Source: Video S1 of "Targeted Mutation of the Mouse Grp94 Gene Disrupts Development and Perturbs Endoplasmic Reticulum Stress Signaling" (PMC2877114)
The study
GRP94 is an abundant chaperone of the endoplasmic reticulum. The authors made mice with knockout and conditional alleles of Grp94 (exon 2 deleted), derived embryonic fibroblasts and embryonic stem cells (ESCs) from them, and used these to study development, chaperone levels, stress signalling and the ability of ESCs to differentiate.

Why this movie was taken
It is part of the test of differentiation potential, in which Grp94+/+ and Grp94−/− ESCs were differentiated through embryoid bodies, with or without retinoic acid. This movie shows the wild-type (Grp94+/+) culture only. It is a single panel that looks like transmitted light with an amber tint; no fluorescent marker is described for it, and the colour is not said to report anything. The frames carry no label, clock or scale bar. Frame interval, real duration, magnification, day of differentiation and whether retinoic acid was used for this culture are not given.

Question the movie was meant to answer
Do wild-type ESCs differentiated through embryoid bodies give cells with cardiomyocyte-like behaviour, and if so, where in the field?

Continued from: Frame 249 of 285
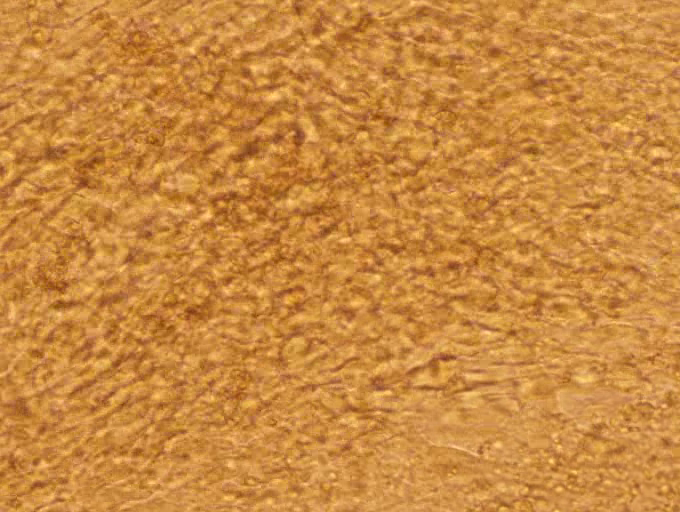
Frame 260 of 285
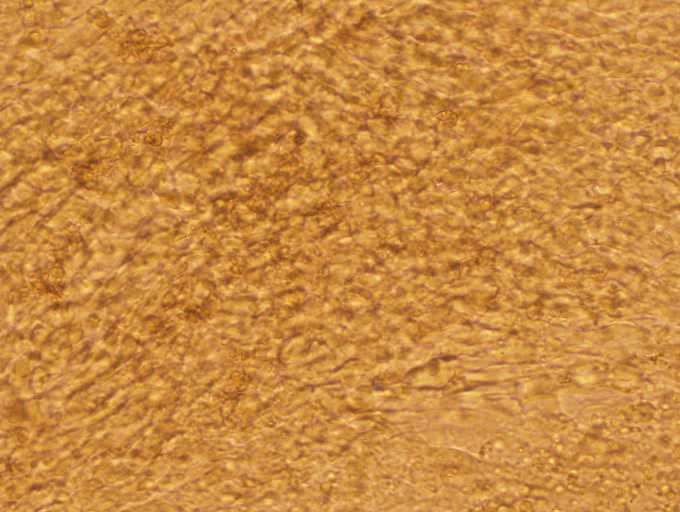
The tissue completes its seventh relaxation and then rests. About a tenth of the displacement is left at frame 249, 2% at 255 and 1% at 260. The lowest clump on the left slips outward and down, and the stretched cells in the thinner area return outward on their own side, so the whole field lengthens together. The texture changes near frame 255 are image effects.

A slow tail has now followed every one of the seven beats, at much the same size and speed, which suggests a stable property of the tissue. Most cross-bridges have probably detached by then, while stretched cells and matrix return slowly against viscous drag. Slow calcium clearance could look the same; in human cardiomyocyte sheets a slow relaxation phase has been tentatively linked to calcium export by sodium–calcium exchange [PMC7511828].

The cells come back to the same arrangement, so their attachments survive each pull. If these are cardiomyocytes, pacemaking cells are probably depolarising again, unseen. The eighth onset remains due around frames 276–277.

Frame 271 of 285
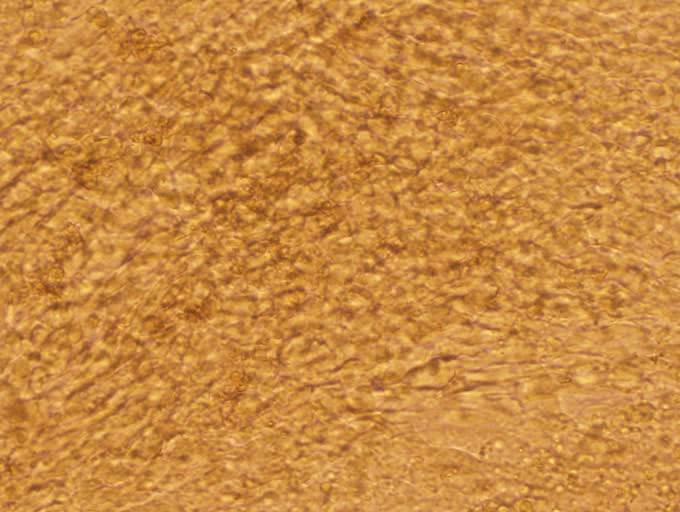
The tissue rests throughout this interval, and no eighth contraction begins by frame 271. The last 1% or so of outward creep from the seventh beat fades, and the cells otherwise keep their positions and spacing on the left, on the opposite side of the dense region and in the thinner area. Fine texture varies slightly without matching movement, so it is not evidence of a weak beat, and no pull has appeared at the upper-right edge where beats begin.

Recoil has therefore taken most of the pause to finish completely, although nearly all of it was over within a few frames of the peak. Attachments between cells have returned the tissue to its resting length, with little active tension left. If these are cardiomyocytes, calcium is probably low and the pacemaking cells are depolarising toward threshold, though neither is visible.

Stillness here is expected, because the eighth onset is due only around frames 276–277. It shows no extra early beat but adds no new interval.

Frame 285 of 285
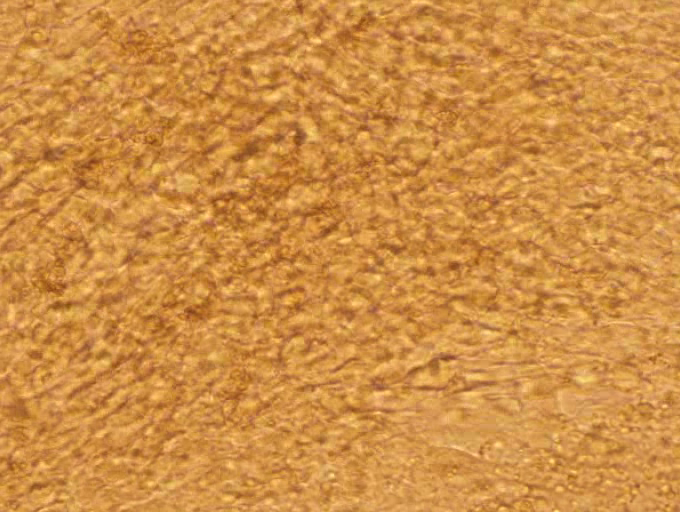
The tissue contracts an eighth time, on schedule, and is almost relaxed when the movie ends. At frame 276 the upper-right dense tissue is pulled toward its outer edge, and the tissue beside it is slightly stretched, while the far left has barely moved. By 277 cells on every side converge, the upper left-hand clumps moving inward and the lowest one also up. The peak is at 279–280, and about 4% of the displacement remains at 285, so the slow tail is cut off. The flat, pale-edged cell in the thinner area moves about 2% of the field width toward the dense region and returns.

The interval is 35 frames, and the eight onsets average 35.3 frames apart. One steady pacing source at or beyond the upper-right edge, probably coupled to cardiomyocyte-like cells through gap junctions, best explains beats that always start on that side and spread across the field. The wild-type culture therefore shows rhythmic, cardiomyocyte-like beating through almost the whole field. The pacing cells themselves, calcium and cell identity remain unseen, and the real beat rate is unknown.

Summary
Wild-type ESCs, differentiated through embryoid bodies, formed a cohesive tissue that beat spontaneously eight times. First movement came at frames 29, 65, 100, 135, 170, 206, 241 and 276, 35–36 frames apart (mean 35.3). Each beat peaked three to five frames later and was over 90% relaxed by about frame eight, followed by a slow tail that faded through the pause.

Almost the whole field took part. Each beat showed first in the upper-right dense tissue, which pulled its neighbours toward it and in the earliest frames stretched them. Shortening then spread leftward, and by the peak all sides converged on the middle. Left-hand cells moved about 3–5% of the field width, and the flat cell in the thinner area about 2%. Cells kept their attachments and returned to the same arrangement, the left side last.

In cardiomyocytes generally, pacemaking cells depolarise, calcium entry and release switch on actomyosin, calcium removal ends the twitch, and gap junctions synchronise neighbours. This sequence probably operates here, but voltage, calcium and coupling were not visible.

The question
Yes: this wild-type culture contains cells with rhythmic, cardiomyocyte-like contraction. Frames 29–37, 65–73, 100–108, 135–143, 170–178, 206–214, 241–249 and 276–285 show the beats, with near-rest between them. Shortening of roughly 5–10% in length occurs over much of the field, including the fibre-like cells of the thinner area. The corner with round bodies shortens least and is probably carried passively. Beats start at or beyond the upper-right edge.

The movie answers the behavioural question clearly and location largely, although moving cells need not all generate force. It does not prove cardiomyocyte identity, give a real beat rate, or show what GRP94 contributes, since no marker, time scale or Grp94−/− culture is included.

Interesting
1. Intervals are constant to within a frame, and every beat begins on the same side. One dominant pacing source at or beyond that edge is likely (fairly confident of the mechanical start; less of the electrical one, since in human cardiomyocyte sheets contraction order need not follow excitation order [PMC7511828]). Voltage or calcium imaging over a wider field would locate it. In mouse ESC-derived ventricular cells, beating depended on L-type calcium channels and sodium–calcium exchange, and blocking the pacemaker current only slowed it [PMC6042741], so those channels and gap junctions are worth blocking in turn.

2. The point of convergence moves from the upper right to the middle within a few frames. This suggests a travelling contraction that first tows relaxed cells and then activates them (fairly confident). Faster imaging would give its speed. Troponin staining with displacement maps would tell whether the fibre-like cells contract or are carried; local laser cuts would test force transmission.

3. Recoil is mostly quick, with a slow tail after all seven beats followed to rest, about 10% of the displacement at its start and under 2% some ten frames later (confident of the tail, not its cause). Viscous drag or slow calcium clearance could produce it. Imaging calcium and motion together would distinguish them: drag predicts movement continuing after calcium has fallen. Slowing calcium removal, by blocking SERCA or sodium–calcium exchange, should lengthen a calcium-dependent tail.

